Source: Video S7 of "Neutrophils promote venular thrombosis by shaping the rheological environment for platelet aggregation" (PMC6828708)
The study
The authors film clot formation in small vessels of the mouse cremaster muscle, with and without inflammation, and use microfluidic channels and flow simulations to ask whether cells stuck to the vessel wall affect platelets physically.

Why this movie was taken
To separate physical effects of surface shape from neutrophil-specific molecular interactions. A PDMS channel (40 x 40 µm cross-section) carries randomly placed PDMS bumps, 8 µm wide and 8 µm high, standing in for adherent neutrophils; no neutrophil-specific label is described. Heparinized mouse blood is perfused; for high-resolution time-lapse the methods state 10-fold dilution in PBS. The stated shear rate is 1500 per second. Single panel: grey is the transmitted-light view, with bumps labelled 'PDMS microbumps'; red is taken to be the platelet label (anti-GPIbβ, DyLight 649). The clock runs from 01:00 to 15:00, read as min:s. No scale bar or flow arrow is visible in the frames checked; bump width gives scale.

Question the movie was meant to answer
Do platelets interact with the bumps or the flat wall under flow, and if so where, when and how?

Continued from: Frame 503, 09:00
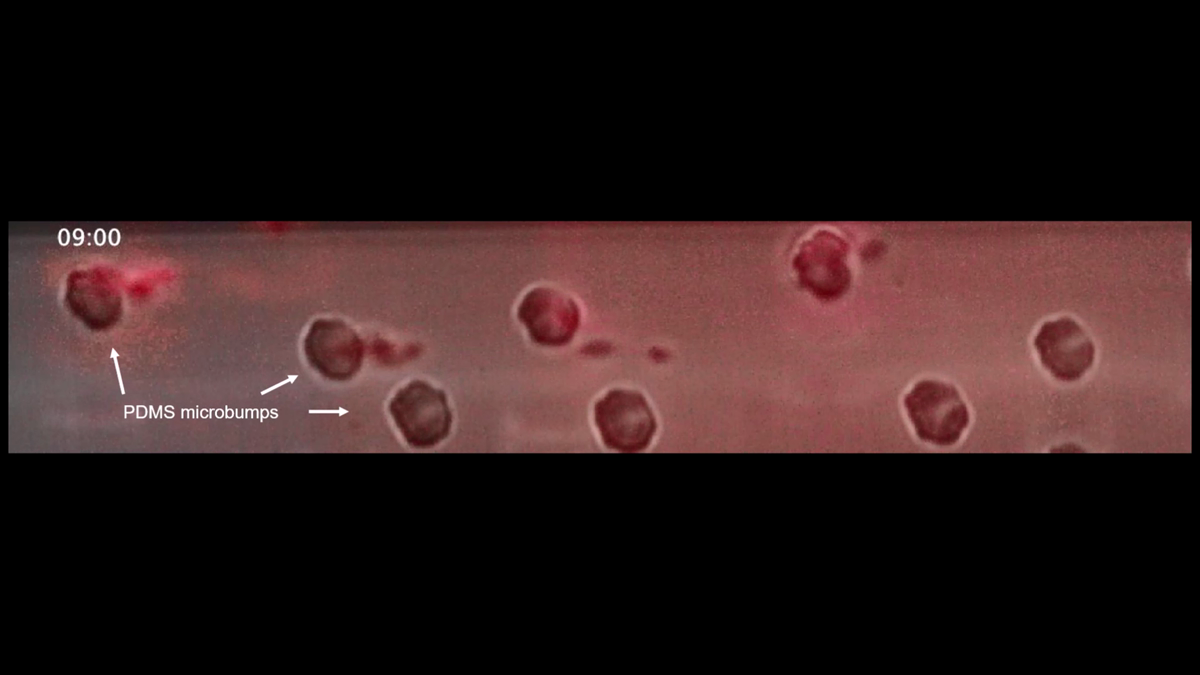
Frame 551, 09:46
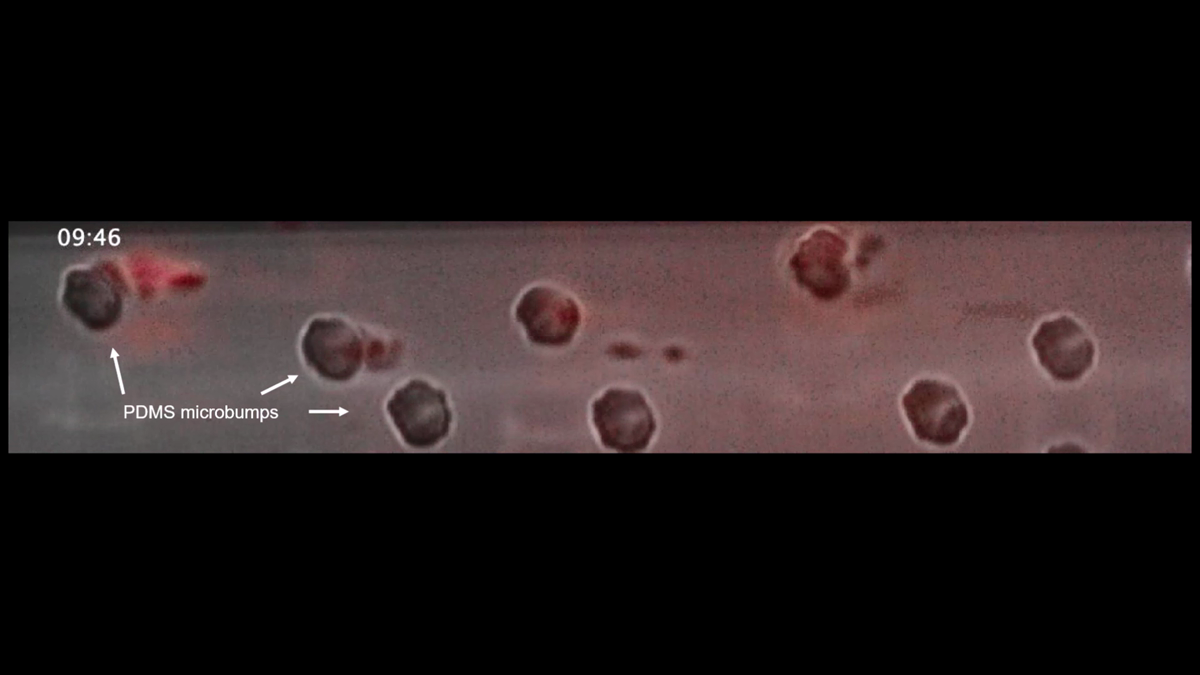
The first labelled bump's new platelets are being dragged off its face into its lee. Label leaves the face mainly between 09:09 and 09:23, starting before the channel-wide glow drops, while a compact leading clump advances steadily, by about 4 µm from 09:14 to 09:46. At roughly 0.1 µm/s it is still strongly restrained, probably by stretching platelet membrane or von Willebrand factor; a smaller clump beside the flank barely moves, so anchorage varies within one aggregate.

The two free-standing clumps stay put until 09:14, advance until 09:37, then pause. The rear one gains about 1.5 µm on the leader, so my shared-tether idea cannot mean a single rigid link; each probably has its own wall bonds or tether segment.

The second labelled bump's tail shortens by 2–3 µm, through tip loss or retraction. The side-wall bump's clump gains a second lobe bridging toward the bump from about 09:23. The lobe carries little label, unlike the bright deposits that arrive fresh elsewhere, so it is more likely older, bleached platelets drawn off the bump than new recruits. Blurred cells still pass at 09:46, and several bumps remain without lasting platelets.

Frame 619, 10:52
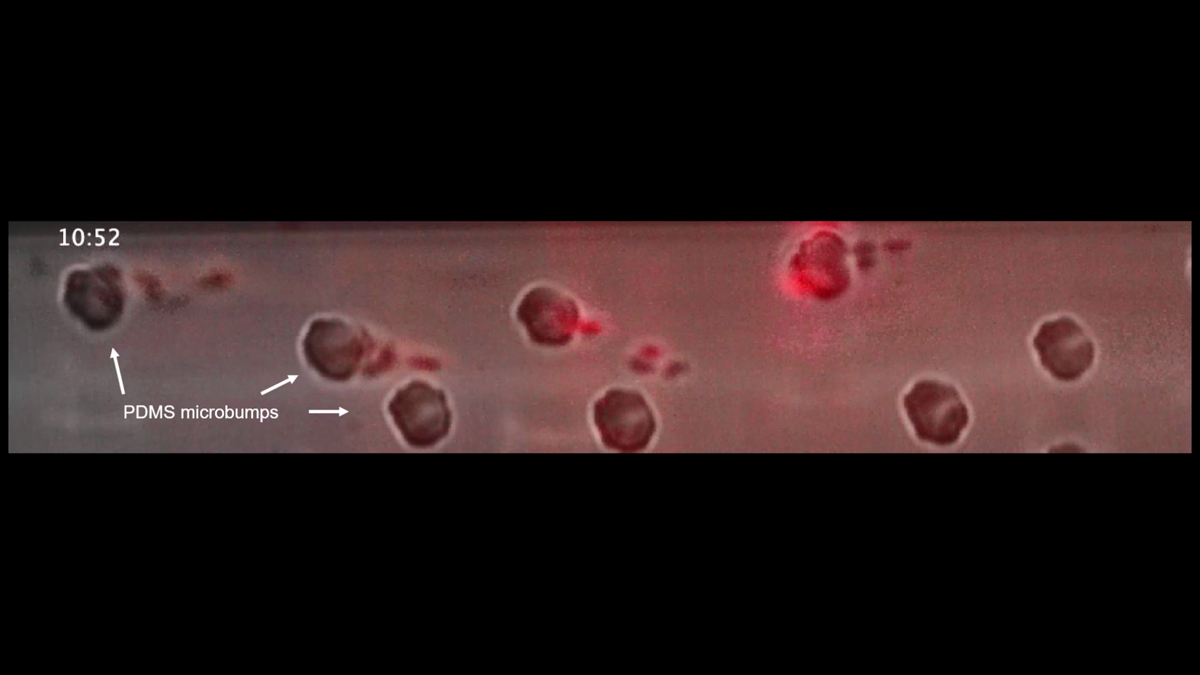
Platelets are now being recruited onto earlier platelets as well as onto bumps. By 09:57 a strongly labelled clump has arrived near the rear free-standing one; it settles against it by about 10:14 and lasts through 10:52, so activated αIIbβ3 or captured von Willebrand factor there probably holds newcomers. The leader scarcely advances but shifts sideways by 1–2 µm, and the rear clump closes much of the gap, supporting separate, compliant anchors.

The second labelled bump's tail regains a distal lobe by 10:06 and keeps it. The first bump's leading clump advances about 4–5 µm by 10:29, then draws back roughly 1 µm by 10:40, again suggesting elastic tethering.

On the side-wall bump, the labelled part of the downstream pair jumps outward by 10:26 to form a second clump. At 10:29 a dark clump touches the bump's upstream edge; by 10:32 it is no longer there, and label over the bump has roughly tripled and stays high, so its platelets were probably captured. At 10:52 a further bright patch appears on the upstream flank, while another deposit projects from the middle bump's lee from 10:49. Both look like arriving aggregates, but their persistence is untested. Platelets can evidently land on oncoming faces, perhaps at stagnation points, even though lasting tails grow in the lee.

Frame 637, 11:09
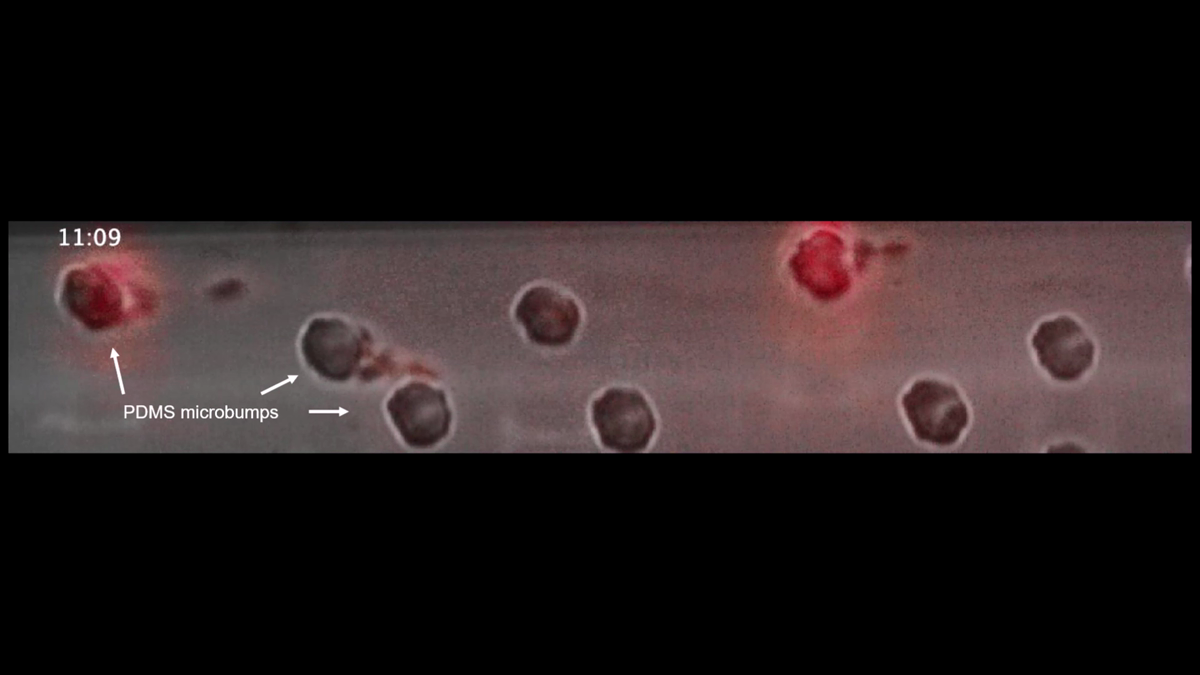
Platelet attachment is turning over quickly, with local losses alongside new capture. The middle bump's lee deposit survives to 10:57 but is gone by 11:00, when a faint blurred patch lies downstream, possibly its platelets leaving. The free-standing clumps, including the recruited neighbour, remain at 11:03 but have all vanished by 11:09. Their dark bodies disappear too, so the channel-wide dimming cannot explain it. Losing them together suggests a shared tether or mutual adhesion failed, perhaps because added platelets increased drag.

The first bump gains strong label over its downstream face and lee between 11:03 and 11:09, probably from an arriving aggregate. Its leading clump advances about 1 µm by 10:57, then holds, so its anchor survives.

On the side-wall bump, label shifts from the upstream flank onto the face by 10:57 and stays there. Platelets probably slid or rolled over the bump, so the upstream landing I noted was transient. This bump's downstream clumps and the second bump's tail persist.

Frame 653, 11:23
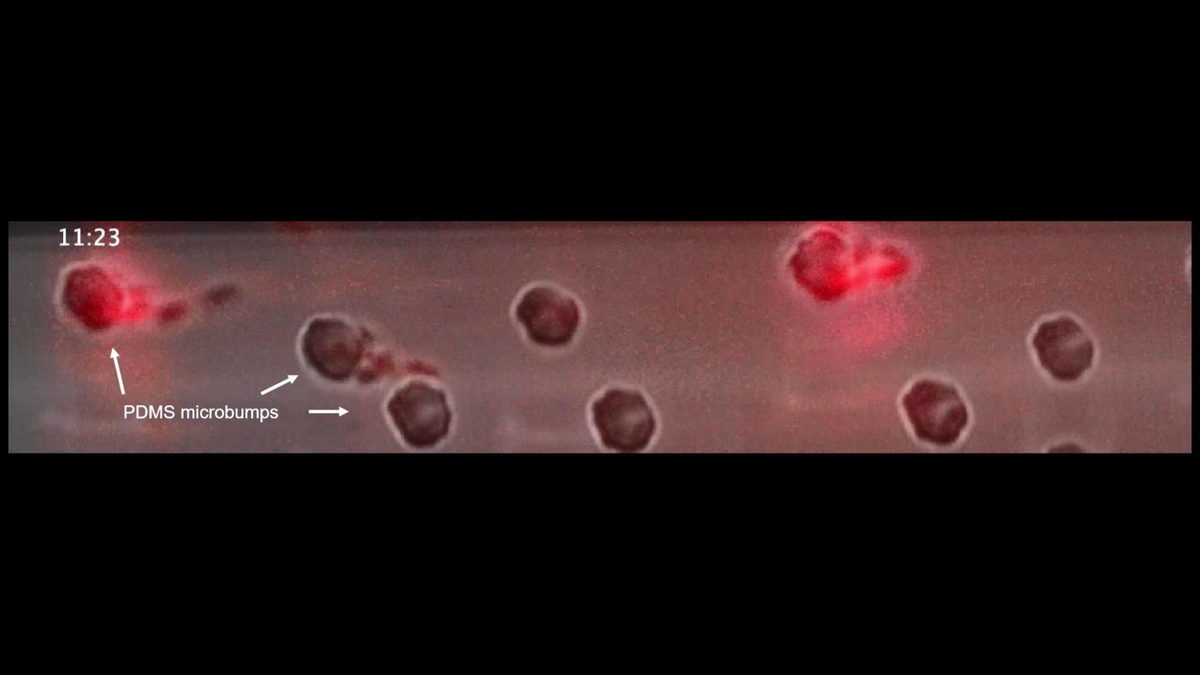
Platelets have suddenly filled the lee of the side-wall bump. Through 11:14 only the two weakly labelled downstream clumps lie there, the nearer one lengthening slightly across the lee. Label rises over the bump's lower flank by 11:17, and by 11:20 a strongly labelled mass bridges that flank to the farther clump, about 6–7 µm downstream, and it holds at 11:23. It appears as the channel-wide glow dips, so this is real platelet gain. Label over bump and lee rises together, roughly doubling in the lee within one image, so platelets sliding off the face cannot account for it; a new aggregate has most likely arrived. The older clumps may help hold it through αIIbβ3 or captured von Willebrand factor.

The first bump's newer platelets spread more gradually: a lobe extends by 11:14 and becomes a distinct clump by 11:23, about 6 µm into the lee. The leading clump ahead of it draws back by roughly 0.5 µm, weakly consistent with elastic tethering. The second bump's tail simply holds.

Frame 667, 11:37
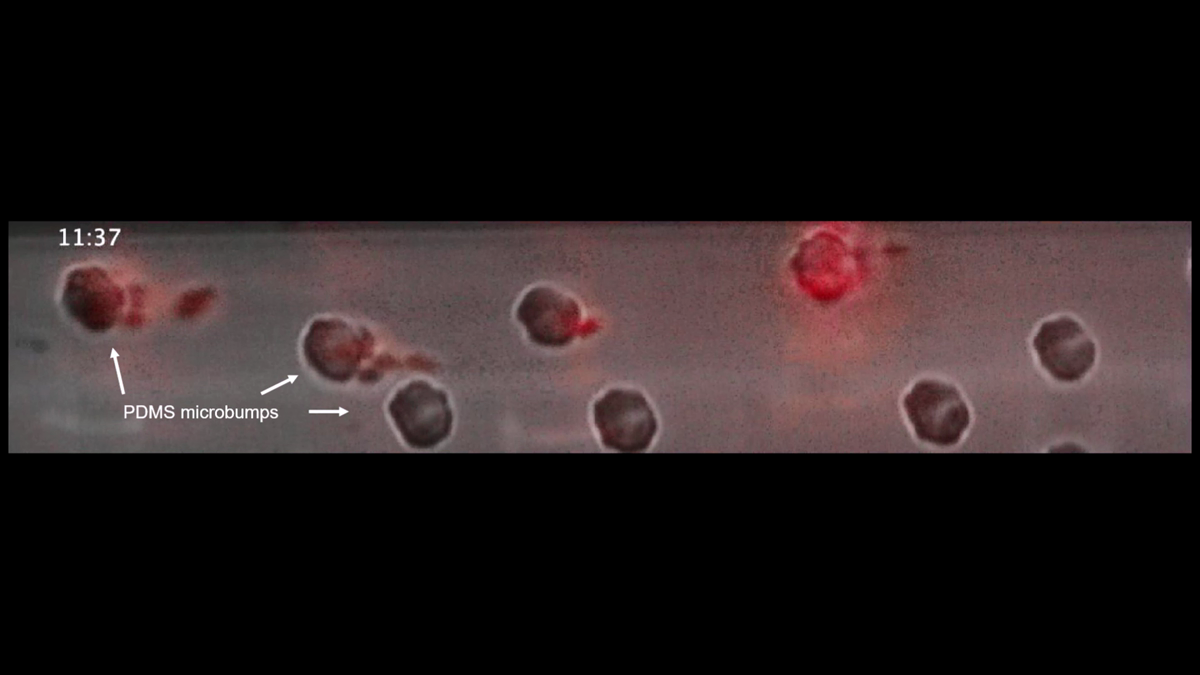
The platelets that had just filled the side-wall bump's lee have been torn away. The mass holds through 11:26. By 11:32 a gap separates it from the bump and its tip has moved about 4 µm downstream, and by 11:34 it is gone. Drag probably broke its attachments before they could mature. The weakly labelled older clumps survive in nearly their former places, and label persists on the bump. Firmly anchored platelets therefore did not secure the newcomers lying against them.

Meanwhile, platelets settle again in the middle bump's lee by 11:26 and remain through 11:37, projecting 2–3 µm. In the same image label also appears over the second bump's face and then slowly fades, so two bumps caught platelets within about 3 s, as a passing shower of aggregates would allow. Capture at the site emptied at 11:00 supports preferential retention there.

On the first bump, the newer clump advances as the leading edge falls back about 3 µm, and the two become one mass by 11:32. Elastic recoil with platelet–platelet adhesion, plausibly through αIIbβ3, fits, although the original leader may simply have detached. The second bump's tail holds.

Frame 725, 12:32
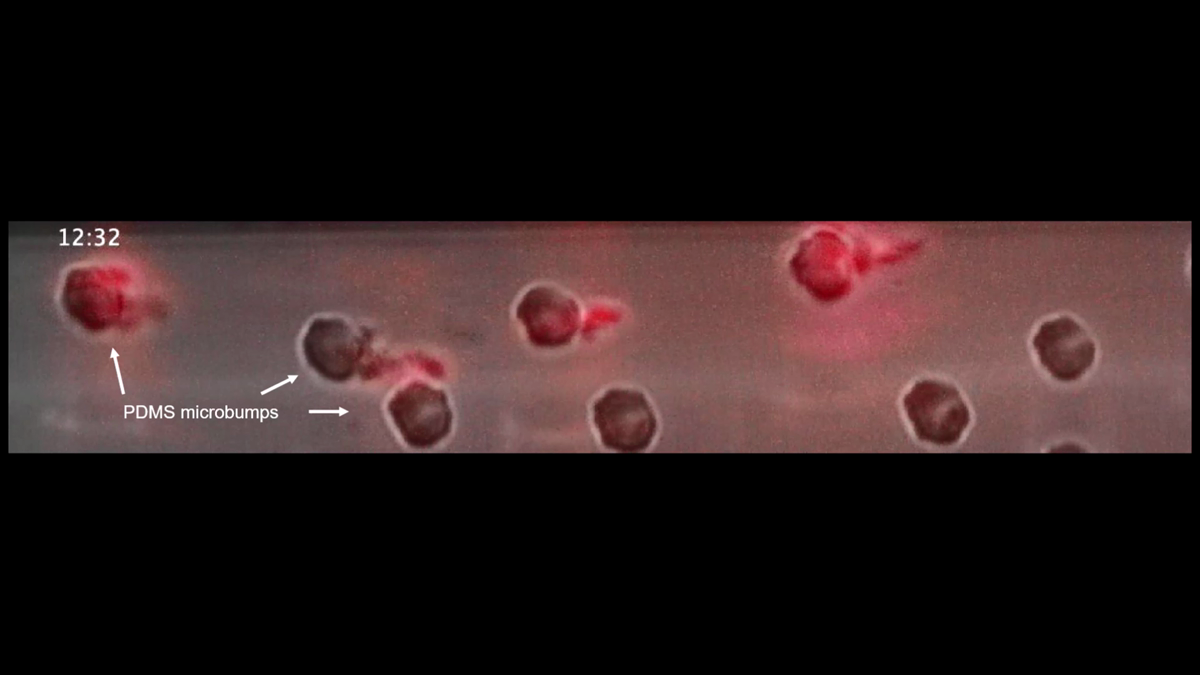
Platelets are rebuilding lee-side tails on several bumps, and the middle bump shows most clearly that a small foothold can grow and last. Its projection roughly doubles to 4–5 µm between 11:37 and 11:46, too suddenly for steady one-by-one capture. Its label then fades smoothly while the tail still holds at 12:32, so firm αIIbβ3 bonds are plausible.

Platelets leave the second bump's face by 11:55 as its tail gains label. They probably slid downstream into the tail, which by 12:32 lies along the third labelled bump's flank, possibly using it as a second support.

The side-wall bump's platelets regrow a tail in pieces. A fresh clump added by 11:46 is drawn outward by 11:55, and label bridges bump to tip, about 8 µm, by 12:32. A dark streak below this tail at 12:06 touches nothing and is gone in the next image, so it is probably a passing blood cell.

Label jumps over the first bump's face and the side-wall bump together at 12:06 and then stays, a second sign that aggregates arrive in bursts. The first bump's tail shortens from about 12 to 6 µm when its distal clump, present at 12:00, detaches by 12:03. The other bumps remain without clear deposits, so shape favours retention in the lee but does not ensure capture.

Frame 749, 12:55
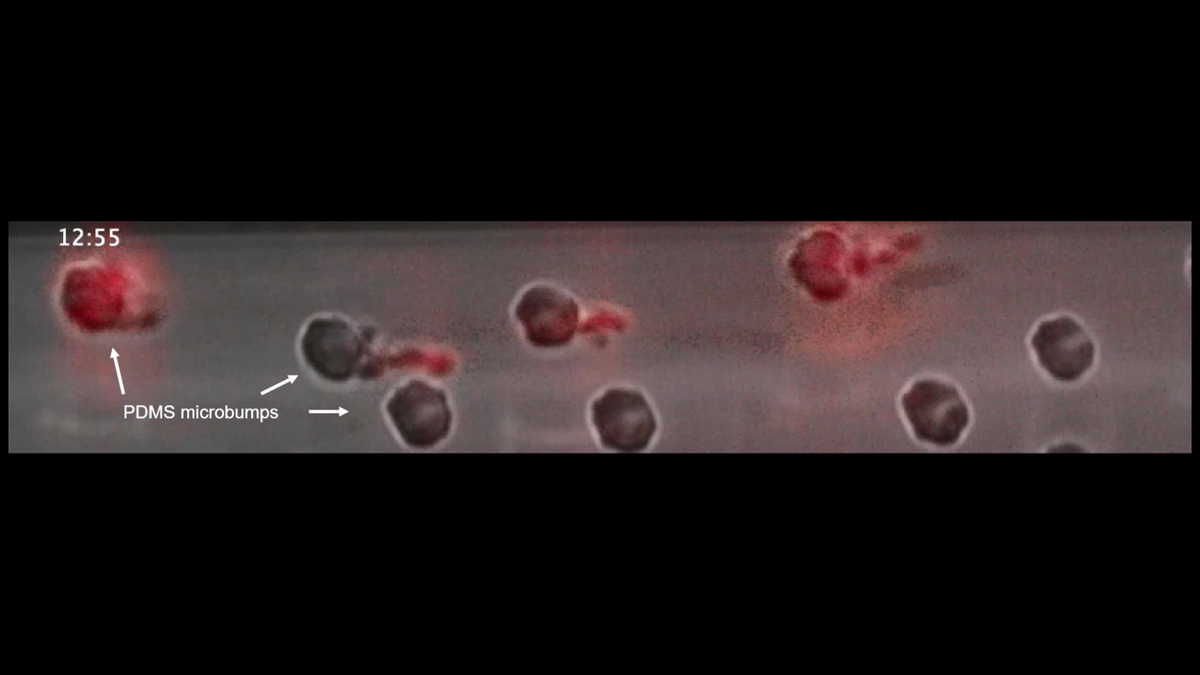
The platelet deposits are mostly consolidating, with a clear gain only on the first bump. Its upstream face is nearly bare at 12:40 but labelled from 12:43. That label persists at 12:52 and 12:55 although the channel-wide glow falls, so platelets have probably been captured there or spread over the face. They could be binding adsorbed von Willebrand factor or platelets already present. This bump's short tail has drawn into a compact, weakly labelled clump near its lower flank.

The second bump's tail straightens and reaches about 1 µm farther, with its label now concentrated toward the tip. It no longer appears pressed against the next bump, weakening my suggestion of a second support; drag and anchorage in its own lee may suffice.

The middle bump's tail holds and carries a small lower lobe from about 12:40, perhaps added platelets. The side-wall bump's tail becomes more beaded while its reach barely changes, as expected if platelet clumps remain linked under tension. Brief dark streaks suggest that blood is still flowing.

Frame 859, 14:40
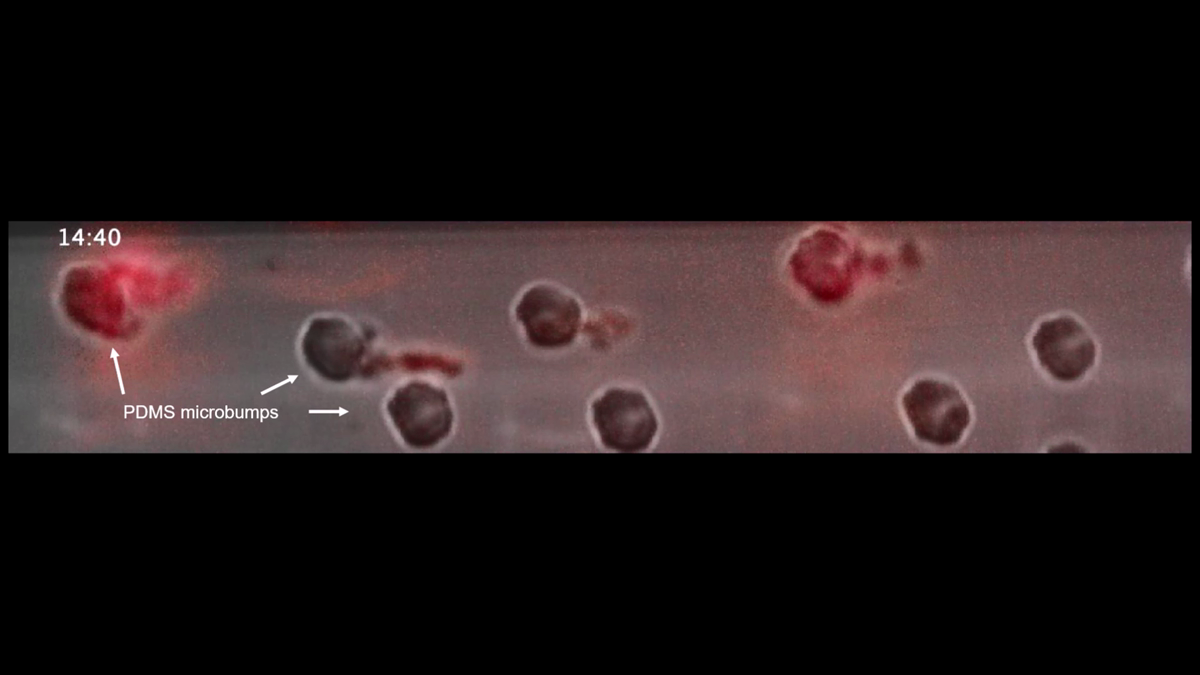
The first bump's platelets have rebuilt a large lee-side tail, while the other tails mostly hold. Strong label spreads over its downstream flank by 13:12 and persists through 13:29 as the channel-wide glow falls, so this is real gain, probably an arriving aggregate plus platelets sliding off the face. The mass trails the flank nearer the side wall and reaches about 7 µm by 14:40; its blur suggests part lies above the focal plane, near the bump's top. A farther tip at 13:49 is gone by 14:03, and the opposite clump shrinks, so growth and loss still coexist.

The second bump's tail thins to a strand ending in a compact clump by 12:58, yet keeps its reach. The visible strand supports tethering, by drawn-out platelets or membrane. At 14:26 a dark body lands midway along it, is labelled in the next image and thickens the tail through 14:40, so the strand itself recruits platelets.

The middle tail keeps its area while its label falls almost threefold, which points to bleaching rather than loss. The side-wall bump's beads persist, and label over that bump doubles at 14:12 and remains, a fresh capture. Faint label on the farthest bump's upstream face from about 14:20 is gone by 14:32, so capture there was brief.

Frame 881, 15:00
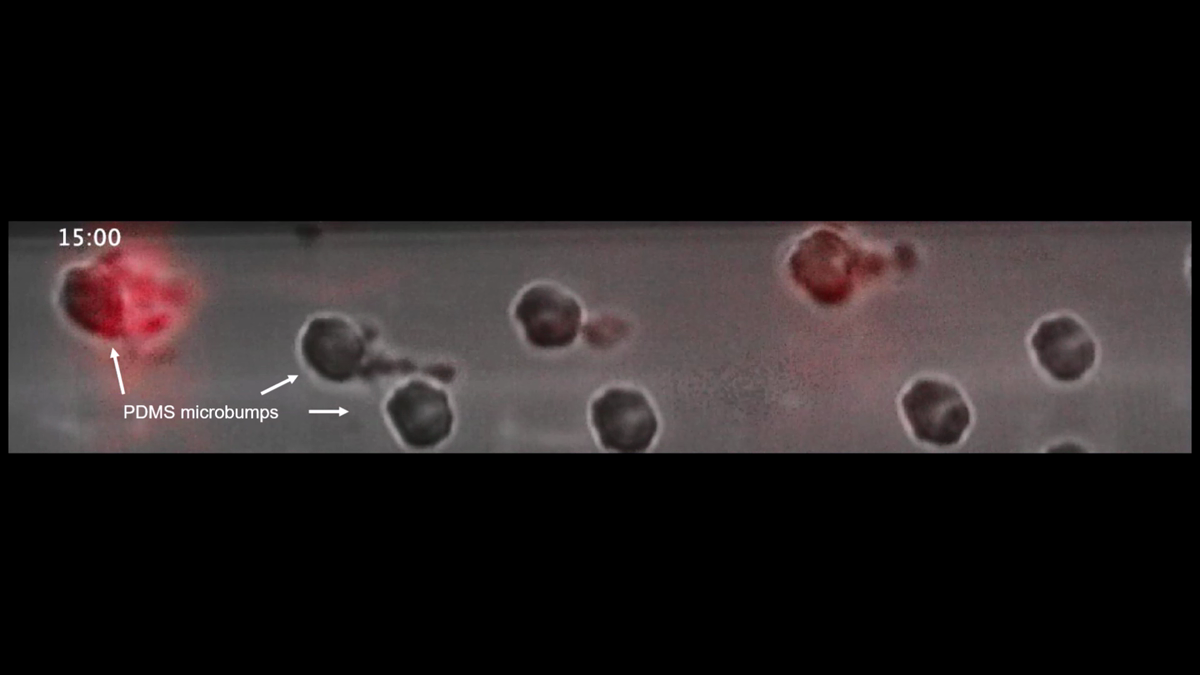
The first bump's platelets have filled the rest of its lee, while the second bump's tail loses material. Until 14:52, the first bump's mass mainly trails the flank nearer the side wall. By 14:58 strong label spans nearly the bump's full width and includes a dense clump about 4 µm downstream; both remain at 15:00. The channel-wide glow falls meanwhile, so this is real gain, probably an arriving aggregate held by earlier platelets. The mass broadens without reaching much farther, consistent with sheltered filling.

The second bump's tail thins into a weakly labelled, beaded strand between 14:49 and 14:58. It stayed thick through the dimming at 14:43, so some platelets have probably detached, making the earlier thickening short-lived. The middle and side-wall tails hold.

Overall, neutrophil-sized shape without neutrophil ligands is sufficient to favour platelet retention in lees, though adhesion probably still needs adsorbed protein. Several bumps remain bare, and gain and loss continue to the end.

